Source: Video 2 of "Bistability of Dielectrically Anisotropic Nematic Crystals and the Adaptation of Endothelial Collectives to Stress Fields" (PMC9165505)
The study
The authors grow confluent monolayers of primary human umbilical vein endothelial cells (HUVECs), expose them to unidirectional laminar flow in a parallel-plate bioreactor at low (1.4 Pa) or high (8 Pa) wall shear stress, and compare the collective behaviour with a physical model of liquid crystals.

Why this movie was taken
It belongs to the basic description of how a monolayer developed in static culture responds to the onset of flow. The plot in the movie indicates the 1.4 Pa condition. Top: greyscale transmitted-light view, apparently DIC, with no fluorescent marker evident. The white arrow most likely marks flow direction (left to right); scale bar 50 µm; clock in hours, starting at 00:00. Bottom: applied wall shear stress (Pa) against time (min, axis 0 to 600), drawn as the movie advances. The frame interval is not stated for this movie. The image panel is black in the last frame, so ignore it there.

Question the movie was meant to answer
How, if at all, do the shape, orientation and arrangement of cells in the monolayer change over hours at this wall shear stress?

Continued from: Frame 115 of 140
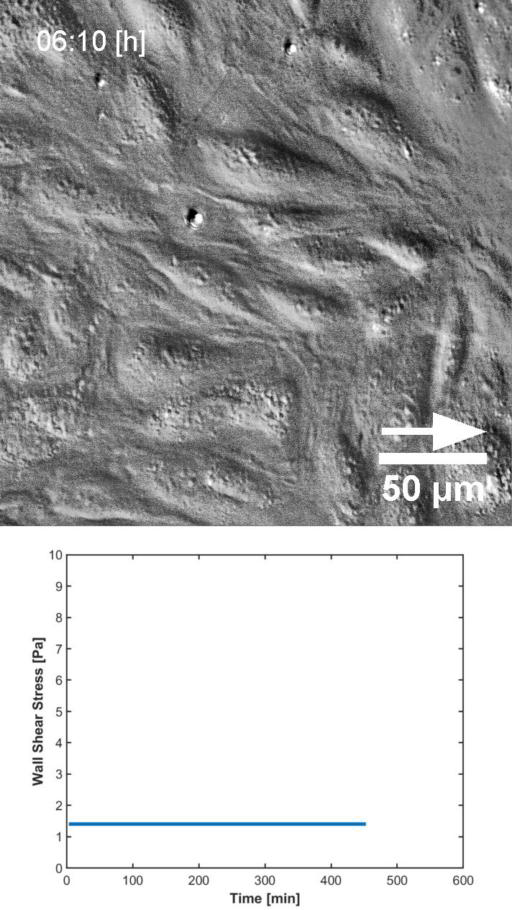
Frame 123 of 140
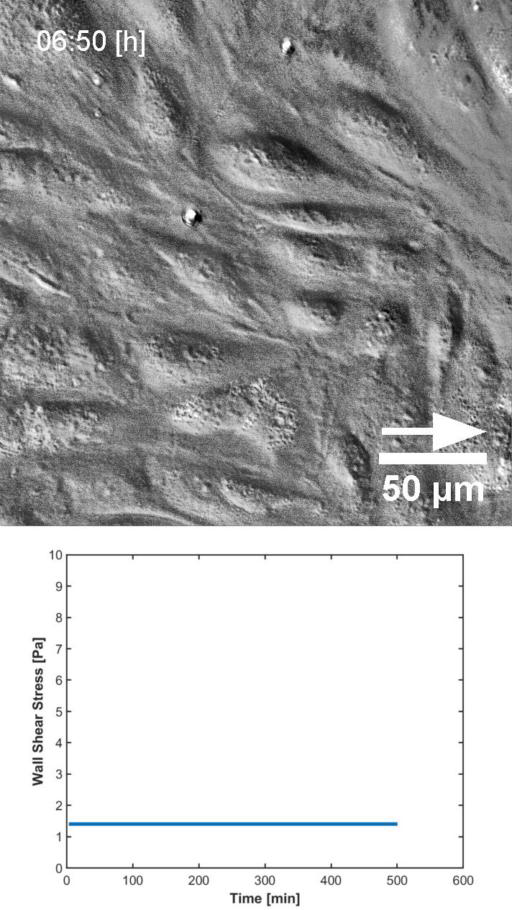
The cross-flow domain is holding, while cells around it redistribute their shape. The slender cell keeps its sharp ridge across the flow, and cross-flow edges on that side are at their strongest by 06:45. The fine parallel lines beside the bent margin below the central pair also persist to 06:45, most distinct near 06:35; if they are stress fibres, the cell is keeping them under tension. The large granular cell stops advancing where it meets them.

Elsewhere the central cell shortens from an oblique lens into a compact dome by about 06:30, and its downstream neighbour gathers into a rounded granular mound by 06:45. Probably local tension is being redistributed through junctions, since neighbours contract while others stretch; no clear gap opens.

Between 06:45 and 06:50 the record is not continuous. Attached specks reverse their shading, so focus was changed, and cells shift about as far as they normally do in 25 minutes, so a pause is also likely. The sunken oblique dome, the thin streamwise ridge beside the central pair, the softer lines and the clearer streamwise edges on the lower upstream side are therefore real shapes at 06:50 whose speed of change can't be judged.

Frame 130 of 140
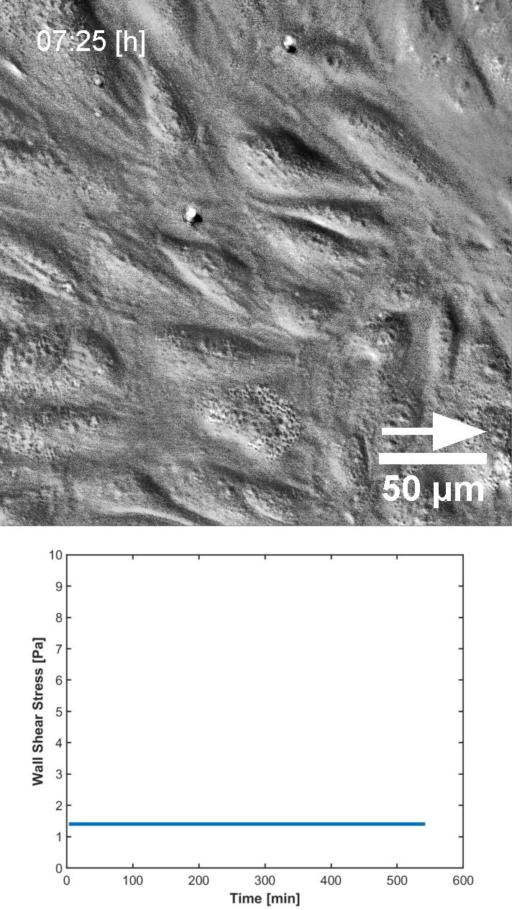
The monolayer is pulling its central cells back onto a shared shallow slant, while the cross-flow domain beside them persists. The central cell holds its compact dome until about 07:00, then sinks and spreads into a low oblique body by 07:25. The streamwise ridge above it tilts off the flow axis from about 07:10 and sharpens into a slanted lens, as the granular cell beneath that ridge and the central cell's upstream neighbour draw out obliquely too. Several neighbours moving toward one slant suggests that junctional tension and packing, probably with shear-biased actomyosin, set a compromise direction.

The bent margin turns clearly across the flow again by 07:10 to 07:20, with fine lines beside it, so any stress fibres there probably survived the change of view at 06:50. The slender cell still lies across the flow, and a cross-flow edge sharpens beside the rounded granular mound. On the lower upstream side, by contrast, cells lie more nearly along the flow. No clear gap opens, so after more than seven hours the sheet remains intact and biased toward the flow, but divided into local domains.

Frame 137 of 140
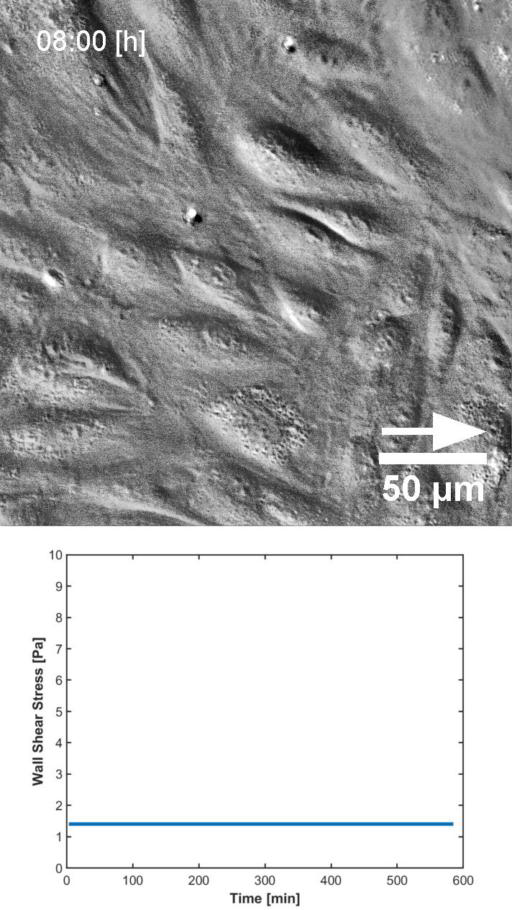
The monolayer is keeping its oblique middle patch, but the shared shallow slant I described last time was too generous. The central cell gathers from a low body into a compact, steeply slanted dome by about 07:55, while the lens above it sharpens and also tilts further from the flow. Probably actomyosin tension and packing outweigh the shear cue there.

Further upstream, an elongated, thin cell margin looks rough and beaded up to 07:35, then gives way within about five minutes to a compact, high-relief knob that creeps a few micrometres upstream by 08:00. Fraying followed by so abrupt a change suggests that a stretched edge lost adhesion and recoiled toward its cell, though a rounded cell process or a fragment could look similar. The adjacent cell then sharpens its upstream edge across the flow, and no clear gap opens, so neighbours may have taken up the released space.

The lower upstream cell gains relief and tapers downstream, and that side of the sheet is now strongly streamwise, while the slender cell stays across the flow. After eight hours at 1.4 Pa, the sheet remains coupled, with more streamwise than cross-flow edges overall but mixed in direction.

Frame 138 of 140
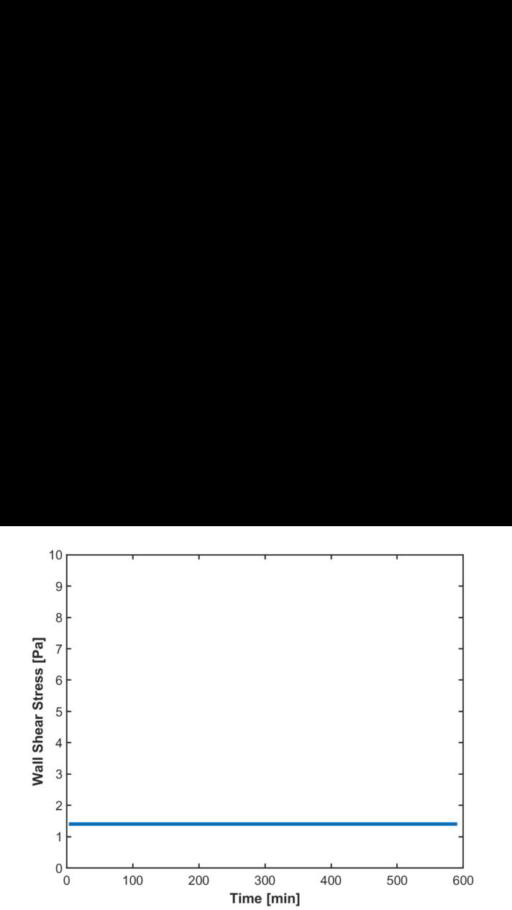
The monolayer can't be followed past 08:00: the cell view is blank here, so its darkness says nothing about cell loss or detachment. Only the shear trace continues, still at about 1.4 Pa, so the load on the cells apparently doesn't change. The trace's time axis reads near 590 min, ahead of the movie clock, so I keep to the clock for timing.

The last visible state therefore stands as the answer for this field. After eight hours the HUVECs form a continuous sheet of longer, narrower cells, with more of them lying along or obliquely to the flow than at the start, but with a cross-flow group beside them and no uniform alignment. Probably actomyosin tension, adhesion and neighbour packing redirect the shear cue. In other work about 60% of HUVECs were flow-aligned after 6 h at 1 Pa, using an orbital shaker (PMC5272905), so partial alignment on this timescale is plausible. Without a matched static control in this view, I can't say how much of the reshaping flow caused.

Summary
HUVECs form a continuous sheet in which each cell grips the substrate and its neighbours, so reshaping must be shared. At 00:00 cell bodies are mostly broad domes with no flow bias. Flow at 1.4 Pa leaves the sheet intact. For the first hour cells crawl together across the flow, at about 8 µm/h on average at first, while domes rise and flatten. That drift fades as streamwise shapes appear from about 01:15. Streamwise bias then grows to a peak near 04:10, as narrow cells form in the middle and on the lower upstream side. It partly declines as a cross-flow domain strengthens downstream until 06:45. The view ends at 08:00 with streamwise, oblique and cross-flow cells side by side and no clear gap seen.

The delay suggests active remodelling, as known from other work: cells sense shear and rebuild actin and adhesions over hours. Junctional tension and packing probably redirect that response.

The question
Mostly answered for this field: cells lengthen, narrow and shift modestly toward the flow, without uniform alignment. Of the edges lying either along or across the flow, the streamwise share goes from 0.50 at 00:00 to 0.60 at 01:20, 0.68 at 04:00, 0.58 at 06:40 and 0.62 at 08:00. In the middle it reaches about 0.9; downstream it falls to about 0.2. DIC favours one diagonal, so the oblique fraction can't be trusted, but streamwise and cross-flow edges are favoured equally. In the same study's 8 Pa movie the share falls from 0.45 to 0.21, so that sheet turns across the flow and the direction of turning differs with shear.

The shear trace runs about 20% ahead of the clock, and focus jumps, probably with a pause, between 06:45 and 06:50. One field without a matched static control cannot prove that flow caused the change.

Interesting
1. Cells migrate within the sheet while attached specks stay fixed. Some upper cells move roughly 20 µm across the flow in the first hour, and typical speed roughly halves over the movie. Later a slender cell and a large granular cell crawl downstream at roughly 11 to 15 µm/h. The movement is well supported; whether flow slows or steers it is not, because nuclei in the study's static culture also move. Test: track labelled nuclei in one field before and after flow onset.

2. A cross-flow domain forms beside streamwise cells and halts an advancing neighbour at a bent margin with fine parallel lines. Stress fibres and junctional tension may stabilise it against shear. The boundary is clear, its mechanism a guess. Growth-factor signalling is another candidate, since added VEGF-A can switch endothelial alignment between parallel and perpendicular to flow (PMC7960671). Test: image live actin and VE-cadherin, map orientation, inhibit ROCK mildly and vary VEGF-A.

3. A thin, beaded cell edge gave way to a compact knob between 07:35 and 07:40, which then crept upstream. This could be adhesion failure and recoil, with neighbours covering the space. Low confidence, because a fragment could look similar. Test: image membrane and paxillin faster, with a permeability tracer.

